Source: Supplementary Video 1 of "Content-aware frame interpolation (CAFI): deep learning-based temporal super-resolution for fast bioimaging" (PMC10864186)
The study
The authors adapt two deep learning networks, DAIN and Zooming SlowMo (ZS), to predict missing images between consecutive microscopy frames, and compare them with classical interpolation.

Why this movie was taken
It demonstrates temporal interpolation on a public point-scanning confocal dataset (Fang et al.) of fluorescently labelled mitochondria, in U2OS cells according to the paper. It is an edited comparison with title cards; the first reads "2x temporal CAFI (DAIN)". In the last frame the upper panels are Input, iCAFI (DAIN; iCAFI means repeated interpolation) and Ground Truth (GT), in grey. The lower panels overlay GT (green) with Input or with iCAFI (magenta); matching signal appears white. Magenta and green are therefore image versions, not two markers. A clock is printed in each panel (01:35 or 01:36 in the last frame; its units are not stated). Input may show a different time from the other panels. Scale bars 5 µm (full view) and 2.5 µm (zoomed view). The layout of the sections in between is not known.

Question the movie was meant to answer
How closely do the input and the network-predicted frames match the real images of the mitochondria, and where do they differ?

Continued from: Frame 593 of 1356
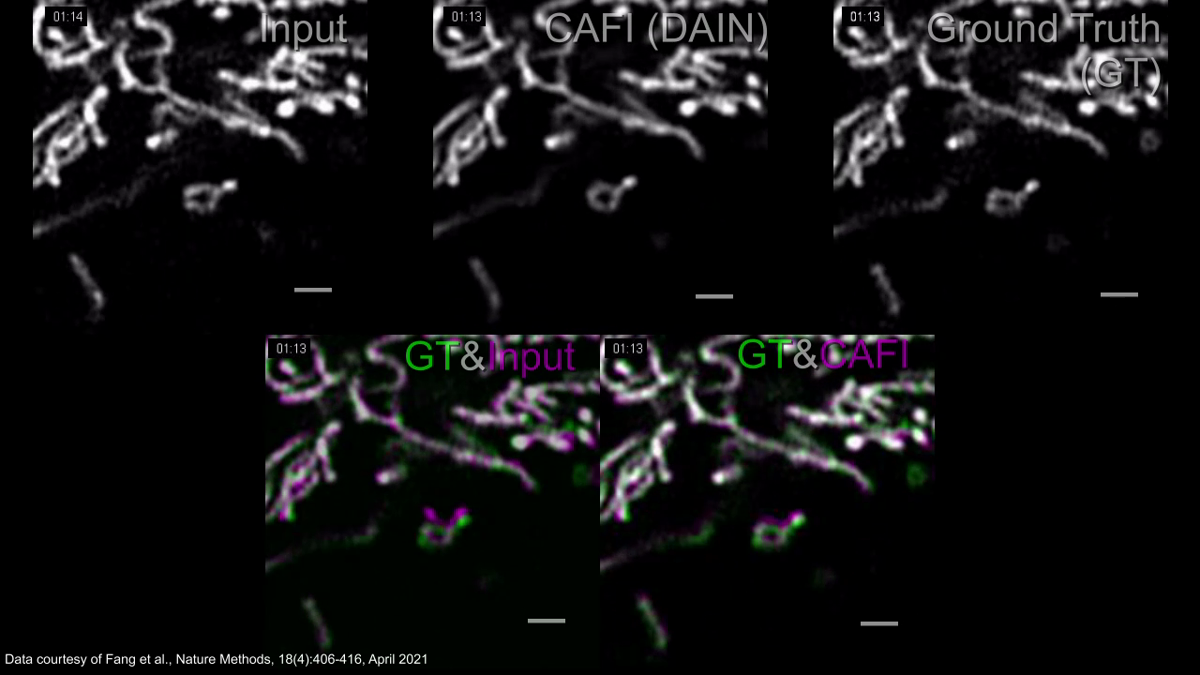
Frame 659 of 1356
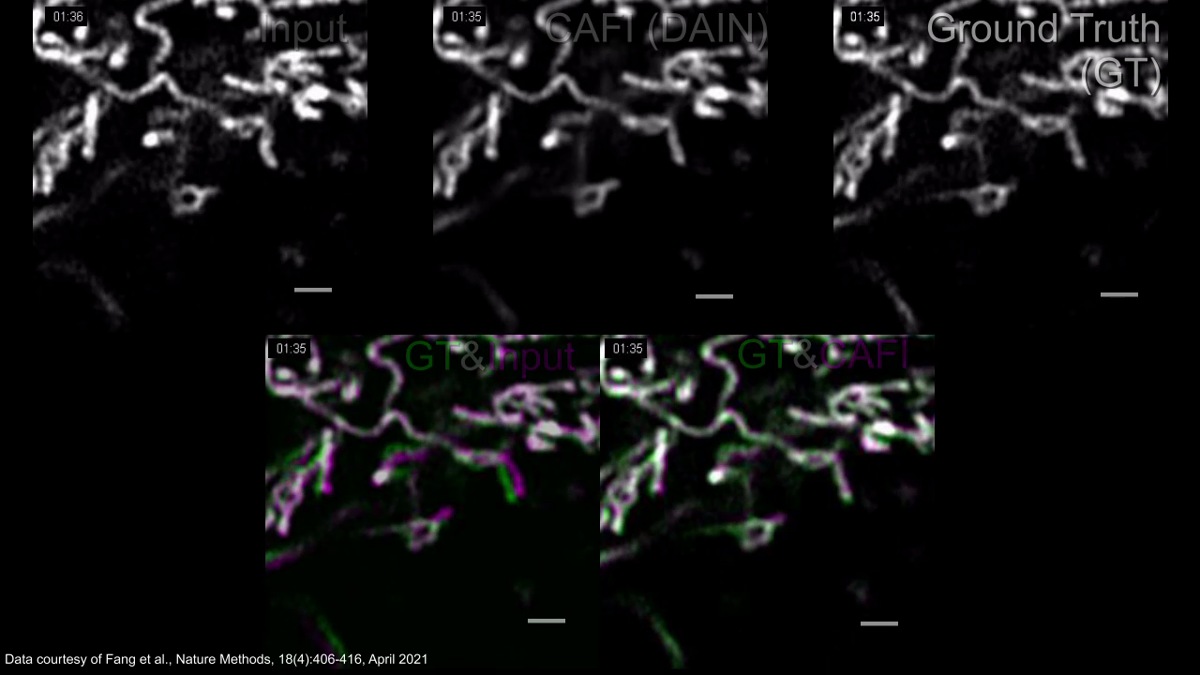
The long tubule running out from the three-way junction repeatedly loses and regains its straight form. It bows at 01:14–01:18, is nearly straight from 01:20 to 01:26, turns wavy in the step to 01:27 and is sharply kinked by 01:30 with its free end bent down; apart from a dim stretch near 01:31 it stays continuous. Release of a motor or tether, or compression from its ends, could explain this. A neighbouring tubule's free end meets it near the kink, so a new contact may also load it.

A thin tubule shoots out beside the small bright mitochondrion at 01:21, passes the ring at 01:22, swings clear of it at 01:23, and by 01:24 meets the faint tubule leading toward the lower arm, with which it forms one wavy strand at 01:25 before dimming. Tubulation followed by tip contact, perhaps fusion, fits this; in other cells such tubules fuse to build the network (PMC7478960). A faint strand later reaches the ring from the side. The ring and tail persist throughout.

The 2x prediction largely misses the thin tubule at 01:21 and at 01:23 leaves it pointing into the ring. At 01:35 it follows the bent end and the ring well but underestimates the dim strand.

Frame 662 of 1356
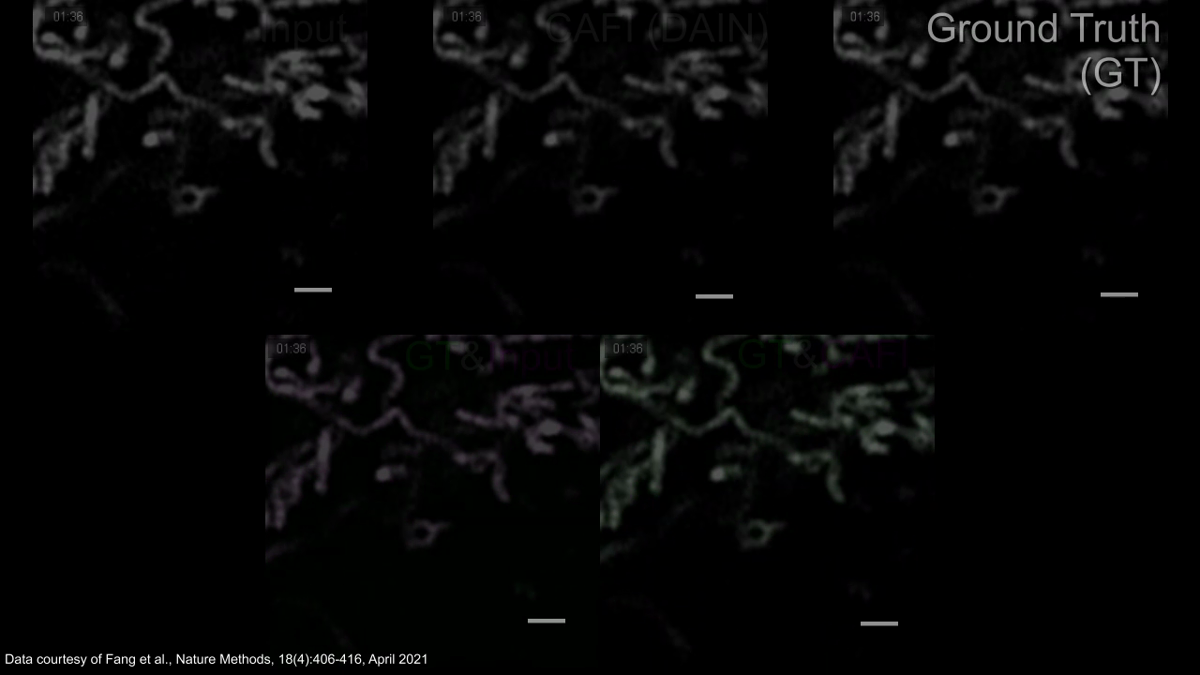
Over the last clock step, 01:35 to 01:36, the mitochondria flex by about a tubule's width or less without visibly dividing or fusing. The kink and the bent-down free end both persist, so the buckled tubule has not sprung straight and is probably held in this shape or no longer under tension. The ring stays closed, its hole looks rounder and its tail tips a little further down, continuing a swing already under way from 01:34 to 01:35. The prediction at 01:35 fitted the real ring and tail of that time better than either neighbouring image, as expected when the motion is spread over both steps.

The dim strand that reached the ring from the side at 01:35 is absent in the Input image at 01:36, which was shown before the fade-out. So brief a signal fits a thin tubule slipping out of focus better than detachment. The mismatches at the tail and free end disappear once all panels show 01:36; at 01:35 the overlaid Input was still the 01:34 image. This even time again adds no test of the prediction.

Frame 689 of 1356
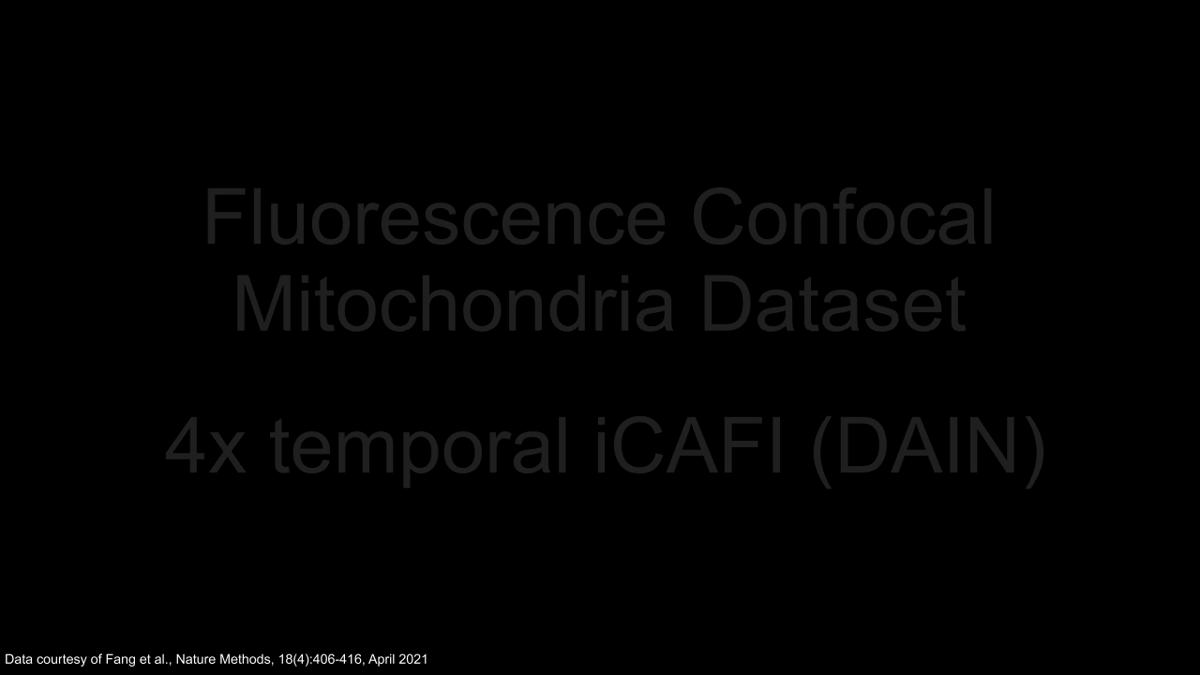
No mitochondria are on screen, so this interval shows nothing new about their movement, division or fusion; the network's disappearance is the edit to a new title card, now naming 4x iCAFI on the same dataset.

What changes is how long the organelles can move unseen. At 4x, three real images are presumably withheld between each pair, so a tubule has four clock steps, not two, to bend, slide or leave focus. If the same recording returns, the earlier views suggest where this should matter. The isolated hook went from curled at 00:10 to nearly straight at 00:11, and the branched mitochondrion left its site between 00:34 and 00:35; even at 2x the network fragmented one and lost the other. The whole swing of the thin tubule past the ring, from 01:21 to 01:23, could now fall between two inputs. The network would then have to guess a path, or omit or blur the organelle. The long parallel tubules, which shift little per step, should still be predicted well.

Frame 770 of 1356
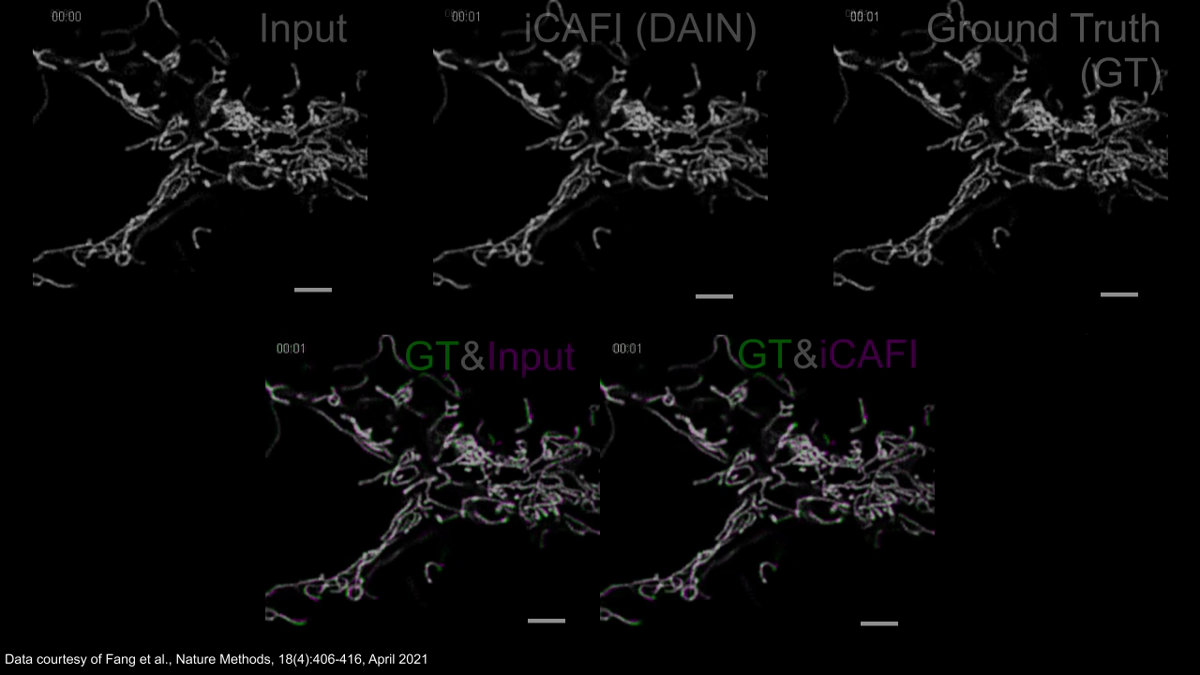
The same mitochondria return at the start of their recording, and this first clock step again shows slight flexing with no visible fission or fusion. The two arms, the dense tangle and the ring near the lower arm's end coincide in Input (00:00) and the real image (00:01), with mismatched edges marking small real displacements of individual tubules.

The network now has to place these movements using real images probably four steps apart. Its 00:01 image keeps the long parallel tubules nearly in register, but mismatches remain at the short tubules above the tangle, the lower arm's end and the isolated hook, whose predicted arm stays more open than the real one. Since this arm bends quickly in its first step, a path drawn steadily towards 00:04 would probably lag behind it. This first comparison supports the expectation that short, loosely held mitochondria suffer most at 4x, although one dim, partly faded-in time point cannot measure how much.

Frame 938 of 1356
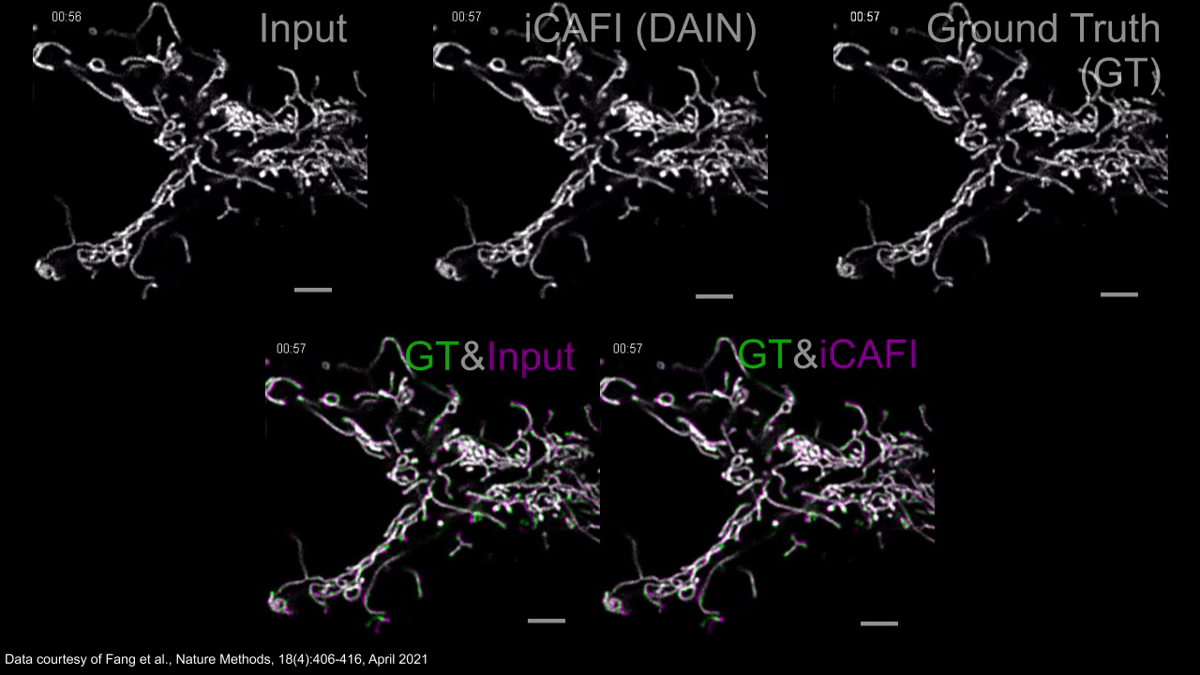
This is the same stretch of recording as before, so the mitochondria's repeated behaviour (the two-armed layout holding while its ends coil and a thin tubule briefly extends, furthest near 00:22) is not a second biological event. What is new is how the 4x prediction treats mitochondria that jump. At 00:11 the real hook is nearly straight, having uncurled in the single step from 00:10, while the Input copy in the overlay is held from 00:08 and still curled. The prediction draws a straight mitochondrion with the fading curl on top of it. At 00:35 it shows the branched mitochondrion near its 00:36 position together with a ghost at the site it had left. The network is apparently blending two real images instead of moving one organelle, because nothing tells it the path.

Tubules probably anchored along tracks stay nearly in register at 00:57. So does the arc beside the lower arm, the thin tubule that stayed at the hook's site after 00:35, but a short rod lying across the tip of a neighbouring tubule is misplaced. At 00:20 and 00:48 the prediction has no displaced edges, only a uniform brightness difference, as expected if these times are real inputs; at 4x, only every fourth time should be a copy.

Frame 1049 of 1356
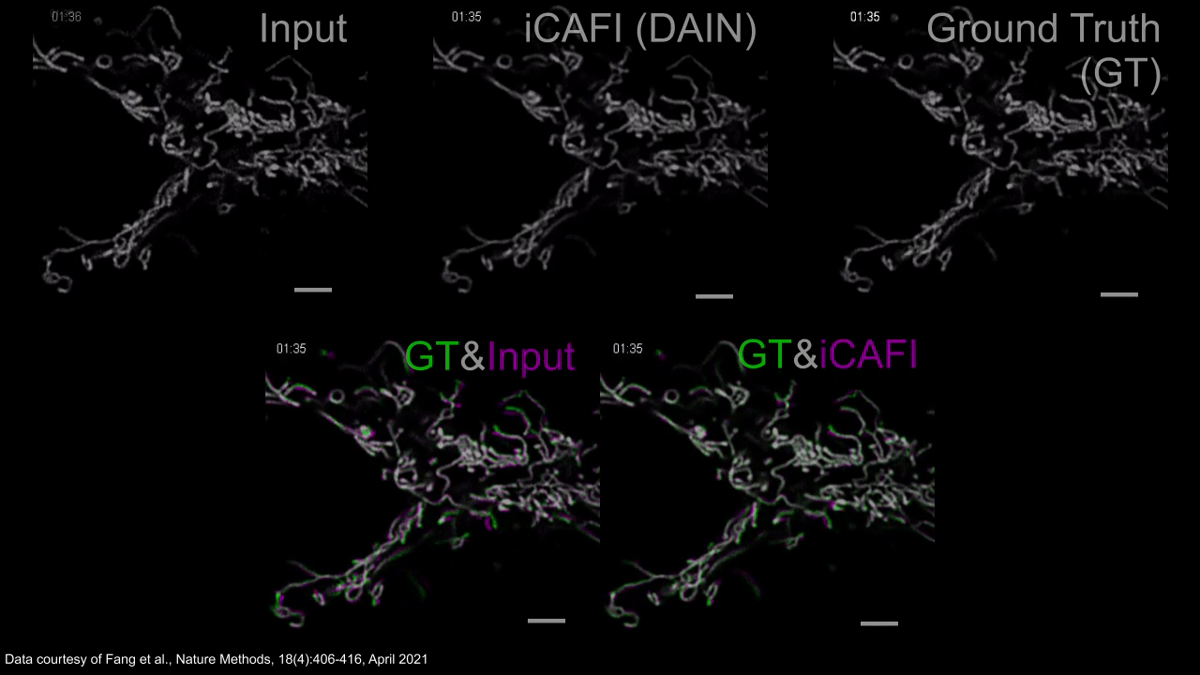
Tubules at the network's free edges lose their extended form while the two arms hold, and this second view narrows the timing. The thin tubule reaching out from the dense side is straight at 01:16, starts to bend near its tip at 01:17–01:19 and is sharply bent by 01:21; its outer part then swings, and by 01:30 it is folded back closer to the stem. This quick change after a long straight phase fits loss of pull better than slow drift. A compact bright bead appears on the upper arm between 01:10 and 01:16 and spreads somewhat later, probably a tubule crumpling or locally swelling.

Prediction and real image coincide at 01:04, 01:16 and 01:28, supporting copies every fourth time. Between them, at 01:10 and 01:22, mobile tubules are misplaced; at 01:35, one step from an input, errors are smaller but the arc beside the lower arm remains mismatched. The Input panel now often runs ahead, reading 01:12 at 01:10, and at these halfway times the overlaid Input is also the later image. Mismatch against Input there marks motion still to come, not motion already made.

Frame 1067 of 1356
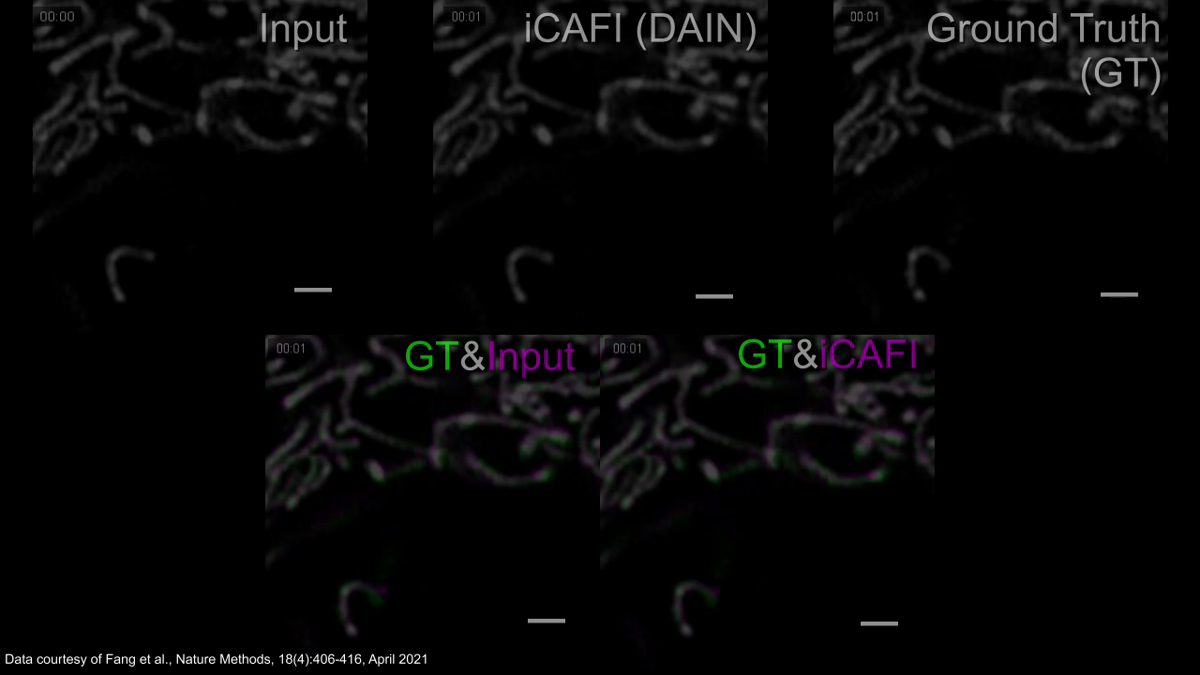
The isolated hook's quick early bend is the clearest event here, seen again because the recording restarts in close-up after fading out at 01:36; this is a replay, not new behaviour. Between Input at 00:00 and the real image at 00:01, its free arm curls inward while its stem hardly moves. The 4x prediction leaves the arm almost as open as in Input, whereas the 2x prediction recovered about half of the curl. At 2x the network probably had the tighter curve at 00:02 as a guide; at 4x its next real image is probably 00:04, so a steady path spreads out a bend that the mitochondrion made mostly at once. Cytoskeletal jostling of a loosely held arm could produce such a fast bend.

The large loop also shifts slightly without visible fission or fusion, and narrow mismatched edges show that the prediction misses part of this shift. The three-way junction and its link stay nearly in register, as expected for better-held tubules. The fade-in still limits judgement of dim ones.

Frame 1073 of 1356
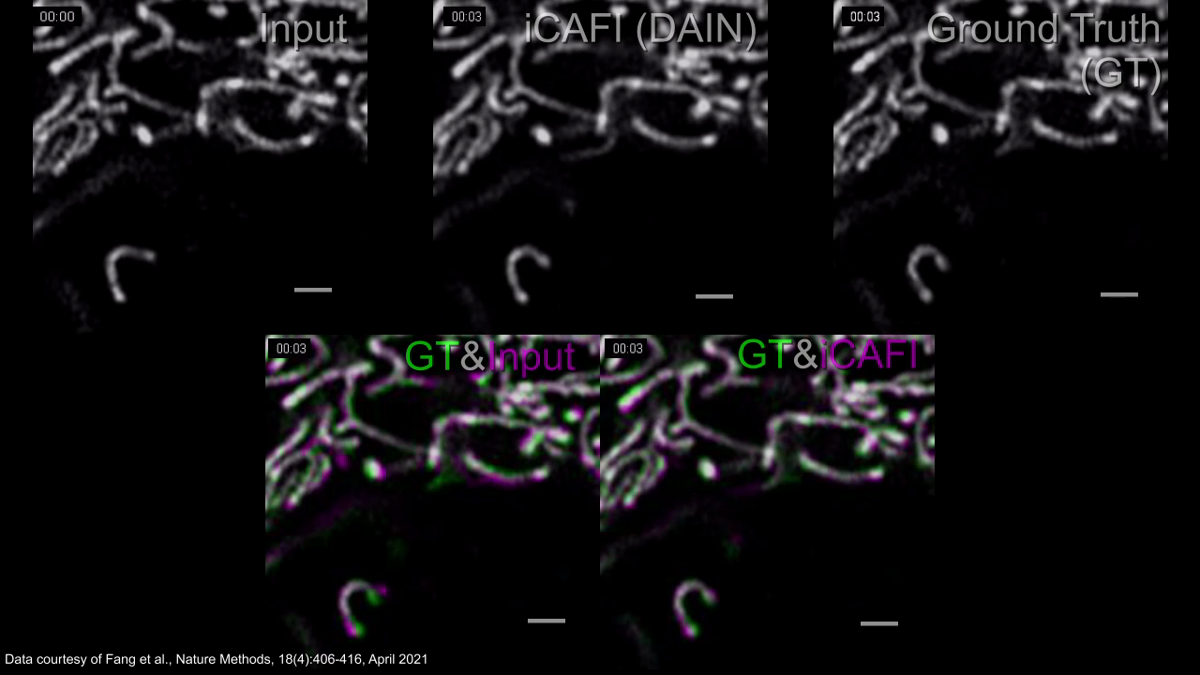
The large loop opens at its lower corner, making this the best candidate so far for a mitochondrial division seen near the moment it happens. The real image still shows a nearly closed loop at 00:02. By 00:03 the lower arc ends short of the corner, where only a small, blurred tail hangs. Brightness was rising with the fade-in, so dimming cannot explain the gap. DRP1-driven fission followed by recoil is one explanation; a mechanical break, or a thin bridge leaving focus, is another. The tail I earlier saw shortening from 00:04 is probably a freed end of this side.

The prediction draws a long, curved tail already at 00:02, before the real loop opens, and again at 00:03, where the real tail is shorter. It probably takes that tail from the 00:04 image, and so mistimes the break.

The real hook stays curled through 00:03 and the prediction nearly catches up, confirming that most of its bend came in the first step.

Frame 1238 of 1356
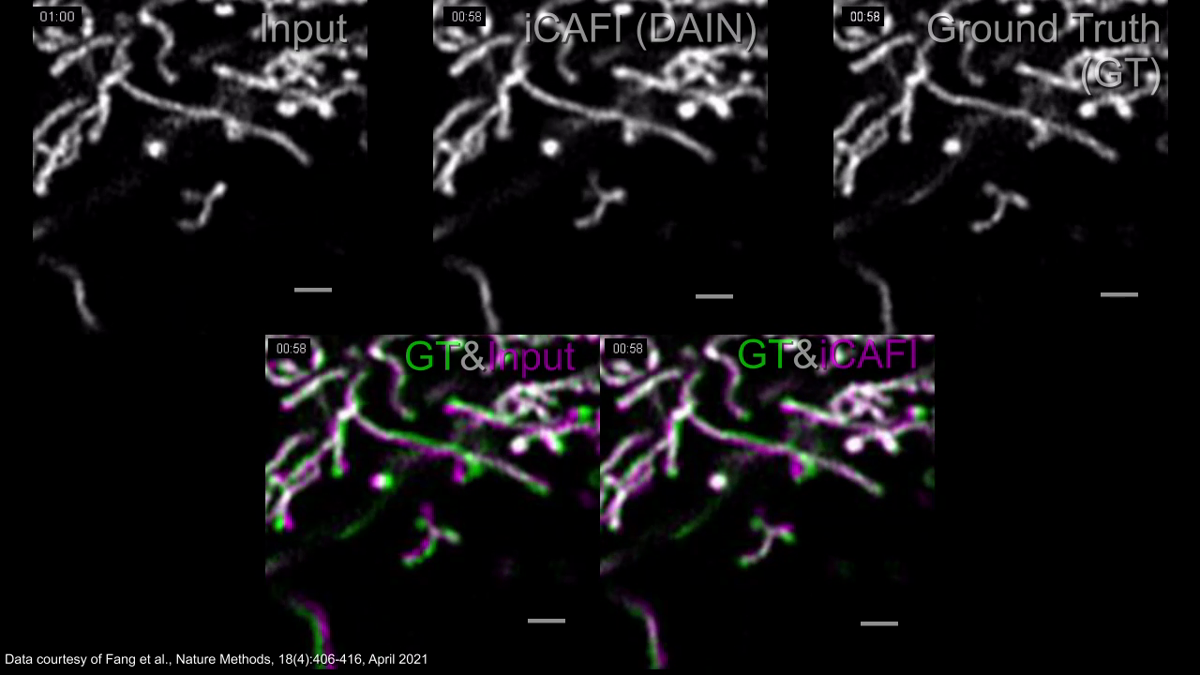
The network trades connections. The loop's lower arc, open since 00:03, does not rejoin its old corner through 00:45, which favours real division over a bridge briefly leaving focus. By about 00:48 this freed tubule meets the link from the three-way junction; the loop's upper side then lets go of the link, ends freely by 00:53, and a stub remains near the old corner. Fusion followed by fission would explain the switch, though close apposition could look the same.

Between 00:34 and 00:35, in one step, the branched mitochondrion leaves the hook's site while the thin tubule stays. The Y there was therefore probably two crossed or briefly touching organelles, one of which was carried away. The 4x prediction cannot place this jump: at 00:33–00:35 it shows the mitochondrion fading out at its old site and fading in at its 00:36 position.

At 00:58, two steps from the input at 01:00, the prediction misplaces the stub and an arm of the branched mitochondrion. It also misses a thin strand near the small bright one, visible at 00:57–00:59 and absent from that input, probably a tubule briefly crossing the focal plane or extending and retracting.

